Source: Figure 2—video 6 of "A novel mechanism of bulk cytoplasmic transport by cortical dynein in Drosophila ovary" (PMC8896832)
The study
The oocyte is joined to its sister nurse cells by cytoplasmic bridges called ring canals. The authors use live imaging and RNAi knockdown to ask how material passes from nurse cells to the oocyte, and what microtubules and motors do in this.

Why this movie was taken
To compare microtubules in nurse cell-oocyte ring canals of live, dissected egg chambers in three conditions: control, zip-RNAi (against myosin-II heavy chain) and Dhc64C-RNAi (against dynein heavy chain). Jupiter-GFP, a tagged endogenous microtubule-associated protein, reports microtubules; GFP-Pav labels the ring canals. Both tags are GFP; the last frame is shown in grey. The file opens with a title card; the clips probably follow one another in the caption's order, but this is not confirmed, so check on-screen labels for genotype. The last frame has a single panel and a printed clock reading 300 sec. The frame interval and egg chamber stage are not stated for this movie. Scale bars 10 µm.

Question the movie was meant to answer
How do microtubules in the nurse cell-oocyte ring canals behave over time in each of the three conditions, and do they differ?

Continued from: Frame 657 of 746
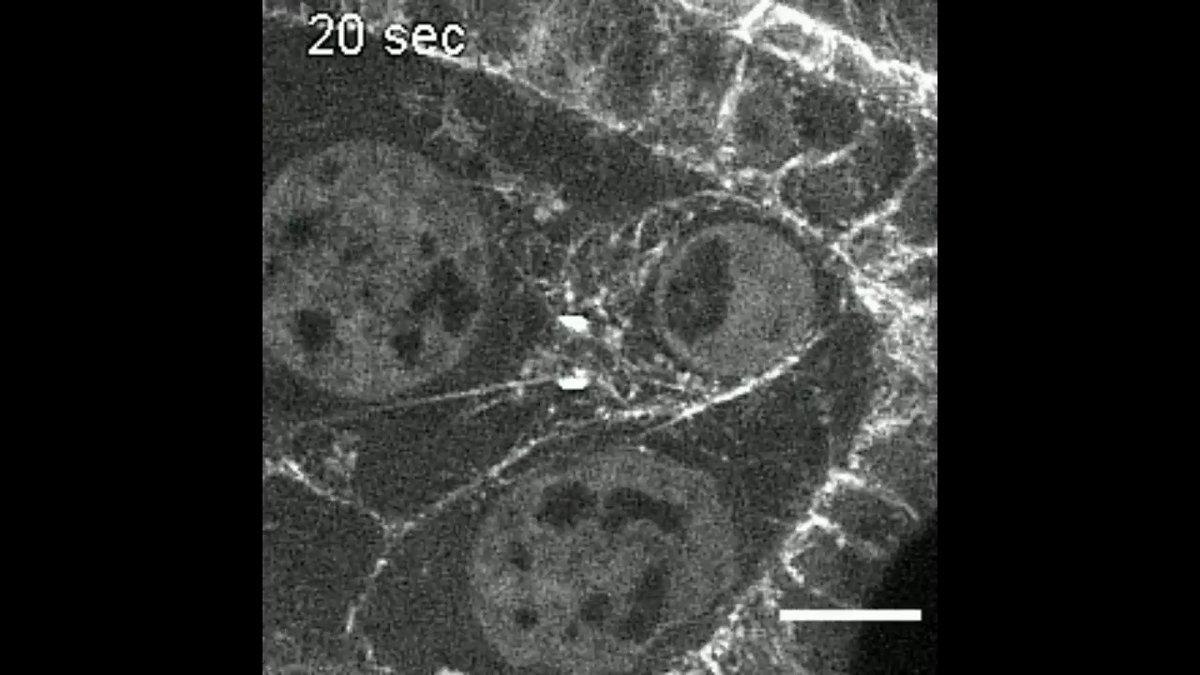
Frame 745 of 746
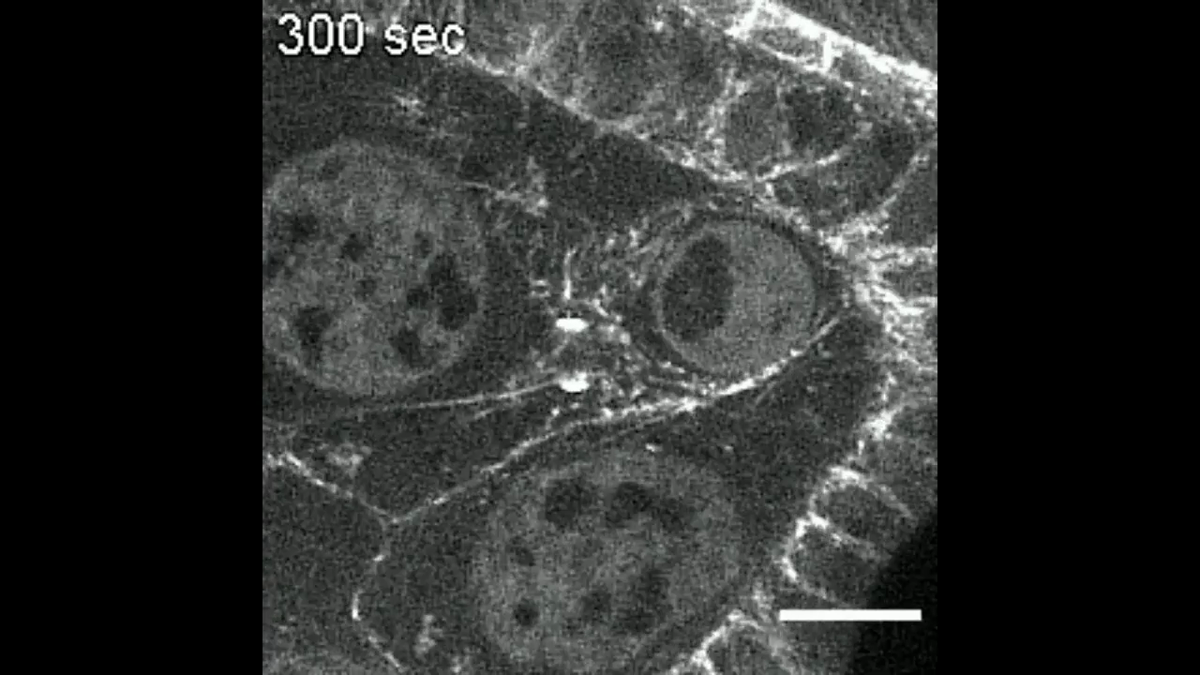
With dynein reduced, the nurse cell-oocyte canal again shows little microtubule transport. In this looped recording, the nearly straight nurse cell line meets the same GFP-Pav rim at every time sampled from 20 to 300 sec, bowing only slightly, and the rims stay about 4 µm apart.

In clock order, the long Jupiter-GFP arc on the follicle-facing side of the oocyte nucleus is already weaker and patchier by 70 sec, so its breakup starts early. Changing follicle cell borders and a wider dark body in the nucleus suggest that focal shift contributes, alongside possible end dynamics. The upright fibre, about 4 µm long, is distinct from about 70 sec onward and gains contrast to the end.

Across the three cells, microtubules remodel with reduced myosin-II, where one filament also appeared to enter the canal, but mostly stay put with reduced dynein. This favours dynein-driven movement, by direct pushing or by flow. One egg chamber per genotype, the small oocyte and no filament seen end to end through a canal limit that conclusion.

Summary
The nurse cells and oocyte share cytoplasm through ring canals, and microtubules at these gateways can serve as dynein tracks or be moved themselves. Each genotype is one egg chamber, recorded for 300 sec and looped.

In the control, a dense Jupiter-GFP mesh persists on the oocyte side of a canal 5-6 µm wide, but its fine pattern is largely replaced within a minute. Nurse cell filaments run into the opening at 20-40 sec and beside both rims at 90-100 sec, then are lost from view.

In zip-RNAi, a nurse cell filament aimed into the opening shortens outside it from about 6 to 3 µm between 5 and 55 sec, while a fibre appears across the pocket on the oocyte side. It probably entered at about 3-4 µm/min. The oocyte bundle, 8-9 µm from the ring, forms a wall by 80-160 sec, loosens by 220 sec and disperses by 285 sec.

In Dhc64C-RNAi, the oocyte is very small and the canal about 4 µm wide. A nearly straight line from the nurse cell side meets the same rim throughout, although oocyte arcs weaken by 70 sec, partly through probable focal shift.

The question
Largely answered for these three cells. Microtubules near the canal keep moving in the control (frames 143-291) and zip-RNAi (frames 363-533), but largely hold position in Dhc64C-RNAi (frames 605-745). Just inside the canal, the fibre pattern after 60 sec correlates with the starting pattern at about 0.1 in the first two and nearly 0.6 in the third. Dynein therefore appears more important than myosin-II for this movement.

Direction is less secure. The zip-RNAi filament points to passage into the oocyte, but its two parts cannot be joined across the diffuse ring signal, and shrinkage or tilt could mimic entry. Direct pushing by dynein, cytoplasmic flow and end dynamics also remain unseparated. One cell per genotype, unknown knockdown strength and stage, a stunted Dhc64C-RNAi oocyte, which could itself alter the comparison, and possible cell border within its persistent line limit the conclusion.

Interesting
1. In zip-RNAi, the first 4 µm of oocyte inside the canal stay about half as bright as the mesh elsewhere for all 300 sec, while the bundle beyond is rebuilt. Steady inflow, or a lack of microtubule anchoring at the opening, could keep this zone clear. The clearance is measured, its cause uncertain. Tracer particles with mitochondrial and lipid markers, in several control and zip-RNAi cells, would test this.

2. Nurse cell filaments are bent in zip-RNAi (frame 363), while the Dhc64C-RNAi line stays nearly straight. Dynein may supply forces that buckle microtubules. Confidence is low, because bundles and cell borders may differ in stiffness. Curvature could be measured with a membrane marker, before and after acute dynein inhibition.

3. The small Dhc64C-RNAi oocyte keeps fibres between canal and nucleus, including a short upright fibre near one rim that is clear from 70 to 300 sec (frame 745). Some microtubules may be anchored or stabilised independently of full dynein levels. Confidence is moderate for persistence and low for anchoring. Photoconverted tubulin, EB1 comets and size-matched controls would separate stable fibres from replacement.

